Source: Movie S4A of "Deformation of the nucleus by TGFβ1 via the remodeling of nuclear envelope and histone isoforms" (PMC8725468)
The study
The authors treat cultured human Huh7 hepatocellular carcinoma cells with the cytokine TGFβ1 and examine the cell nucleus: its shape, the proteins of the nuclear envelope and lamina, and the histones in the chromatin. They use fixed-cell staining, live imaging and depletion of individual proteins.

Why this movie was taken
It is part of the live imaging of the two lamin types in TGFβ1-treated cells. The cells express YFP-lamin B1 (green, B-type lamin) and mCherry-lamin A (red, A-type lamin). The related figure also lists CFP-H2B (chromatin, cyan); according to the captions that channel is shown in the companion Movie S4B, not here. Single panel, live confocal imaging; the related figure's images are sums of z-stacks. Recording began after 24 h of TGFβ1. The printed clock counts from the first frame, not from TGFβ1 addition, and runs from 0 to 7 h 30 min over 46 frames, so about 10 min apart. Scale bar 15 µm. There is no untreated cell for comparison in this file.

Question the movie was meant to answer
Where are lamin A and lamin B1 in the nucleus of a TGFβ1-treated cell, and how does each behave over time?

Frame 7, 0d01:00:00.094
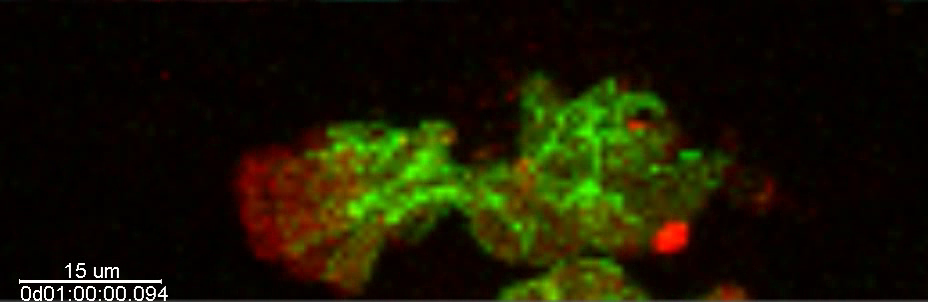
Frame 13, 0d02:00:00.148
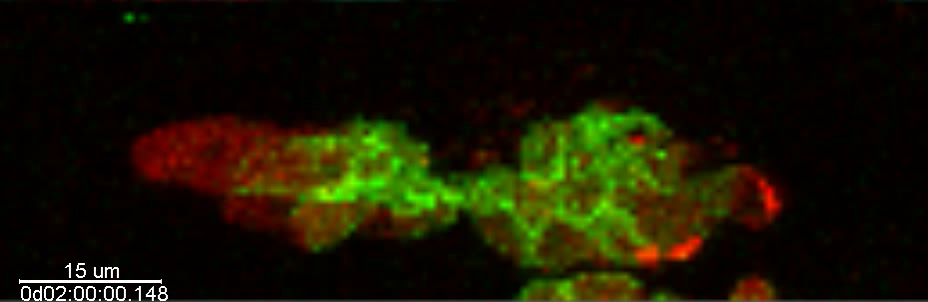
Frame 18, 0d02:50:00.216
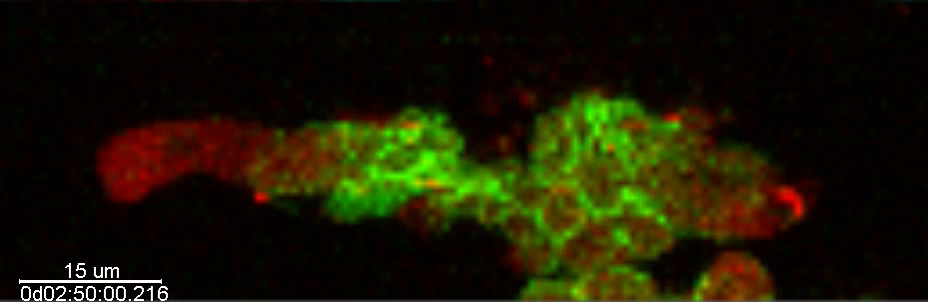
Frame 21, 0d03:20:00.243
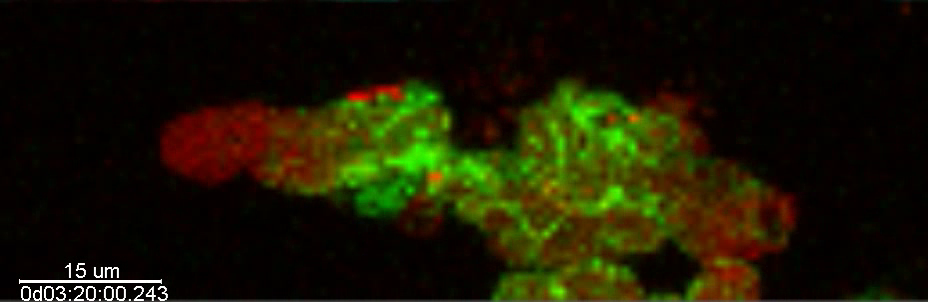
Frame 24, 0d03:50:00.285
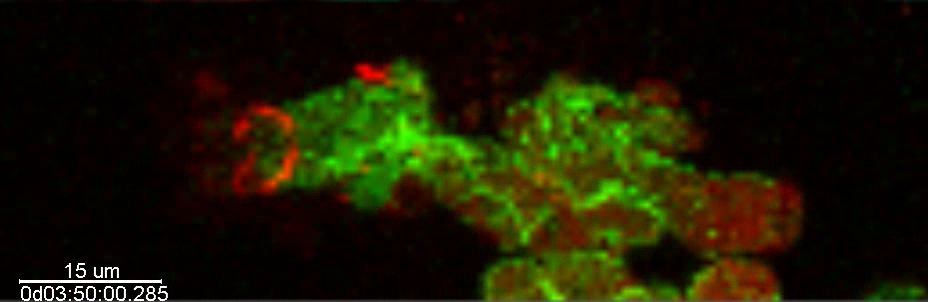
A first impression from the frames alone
Five separate losses of diffuse lamin A, each paired with a local lamin A plaque, ring or focus while lamin B1 stays. Frames show it: near 0:50, 2:20, 3:50, 5:10 and 6:40 a lobe loses diffuse mCherry-lamin A within one or two frames, keeps YFP-lamin B1, and gains an intense marginal lamin A structure. Haze rises outside in three of the events. Established knowledge: mobile A-type lamins are recruited to nuclear envelope ruptures, whereas farnesylated lamin B1 is not. Inference: these are serial interphase ruptures, at least five in 7.5 h in two nuclei. That would make rupture a frequent state in these lobed nuclei, with possible consequences for the histone changes the study examines.

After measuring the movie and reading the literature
Serial nuclear ruptures marked by lamin A plaques
In TGFβ1-treated liver cancer cells, nuclear lobes one after another lose their diffuse lamin A and gain a bright lamin A patch, most likely from repeated tearing and resealing of the nuclear envelope, which the source paper already reports.

What could not be tested comes first: this cell carries no reporter of envelope leakage, the raw z-stacks are not given, and there is no untreated movie with tagged lamins. Rupture in this movie is therefore an inference.

The lamina is a protein mesh under the nuclear envelope. Lamin B1 is membrane-anchored; part of lamin A is free inside the nucleus. The first reader saw five moments when a lobe loses free lamin A, keeps lamin B1 and gains a bright lamin A patch. All five, in two nuclei, are in the pixels. The clearest is at 3:50, when the left bulb and its base drop from 67 to 32 units in two frames and a ring appears. The flank (72 to 30) and the neighbour at 5:10 (71 to 38) and 6:40 (83 to 56) follow suit; the event at 0:50 is milder (80 to 59). Opposite lobes are flat, so bleaching or scaling is not the cause.

Several measurements weaken the description. Haze outside is clear in two events, not three. The bulb had little lamin B1 to keep. An unbiased pixel screen finds the first three events but not the last two, which lie at the frame edge, and its inverse control is equally noisy. Extra plaques make five an approximate count.

The best explanation is rupture and repair. The neighbour's lobe refills within about 30 minutes. In a sister movie, one nucleus, the nuclear GFP reporter falls from 74 to 53 in the frame where the lamin A patch forms, and recovers over 90 minutes; there, however, diffuse lamin A falls more slowly and across the whole nucleus. A third nucleus shows three plaque episodes in 15 hours. The cause and molecular mechanism are untested here.

The paper already says this. It states that the envelope constitutively ruptured and reformed, with lamin A clustering and lamin B1 relatively stationary. Figure 3D plots recurrent clusters, Figure 3E prints the 3:50 event, Figure 3F,G shows the reporter leak, and Figure 5 takes up the histone consequence. Figure S3 could not be displayed. Work in other cells explains the asymmetry: mobile A-type lamins are drawn to ruptures through the DNA-binding protein BAF, farnesylated lamin B1 is not.

What is left is a count of about five events in two nuclei and a hint that loss can be confined to one lobe, which the two other nuclei do not support. Both are modest and uncontrolled.

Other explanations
1. Lobe folding or leaving the focal volume (5% for at least one event, chiefly E2): B1 and H2B hold or rise in the same box and the paper's images are z-sums; raw stacks not available.
2. Lamin A disassembly without a membrane breach (5%, mainly E2, E4): for it, no NLS marker here and no haze in 3 of 5; against it, haze in E3 and E5 and the NLS leak with plaque in S5A.
3. Bleaching, rescaling or splicing (under 1%): control lobes are flat and E4 refills.
4. Mitosis or apoptosis (under 1%): H2B brightens in E3 and E5, but there is no division or fragmentation in 7.5 h; E5's outcome is not seen.

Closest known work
Nearest: PMC8725468, the source (opened): same movie, same reading, E3 printed. Left as new: only the count in this file.
PMC8909658 (opened, passages): mobile nucleoplasmic A-type lamins go to ruptures through BAF; farnesylated lamin B1 does not. Differs: laser or compression, BJ-5ta and MCF10A.
PMC9617480 (opened, passages): lamins C and A accumulate at laser ruptures in mouse fibroblasts; cites earlier work that LA/C but not LB1 relocates after mechanical rupture.
PMC8928808 (abstract only): curvature dilutes lamin B and favours rupture in cancer cells.
PMC8657813 (abstract only): transient interphase ruptures and ESCRT repair.

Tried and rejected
Global bleaching or rescaling: rejected by frame totals and flat lobes. Fixed-box haze was unreliable as nuclei moved, replaced by an annulus. An unmasked plaque threshold on S5A and S3 failed, so S5A was redone with the H2B mask and a red-over-green plaque test. An unbiased pixel screen found E1-E3 but not E4-E5, and its inverse control was as noisy, so the count rests on tracked boxes and eye. A rupture rate was not attempted: two nuclei, no control.

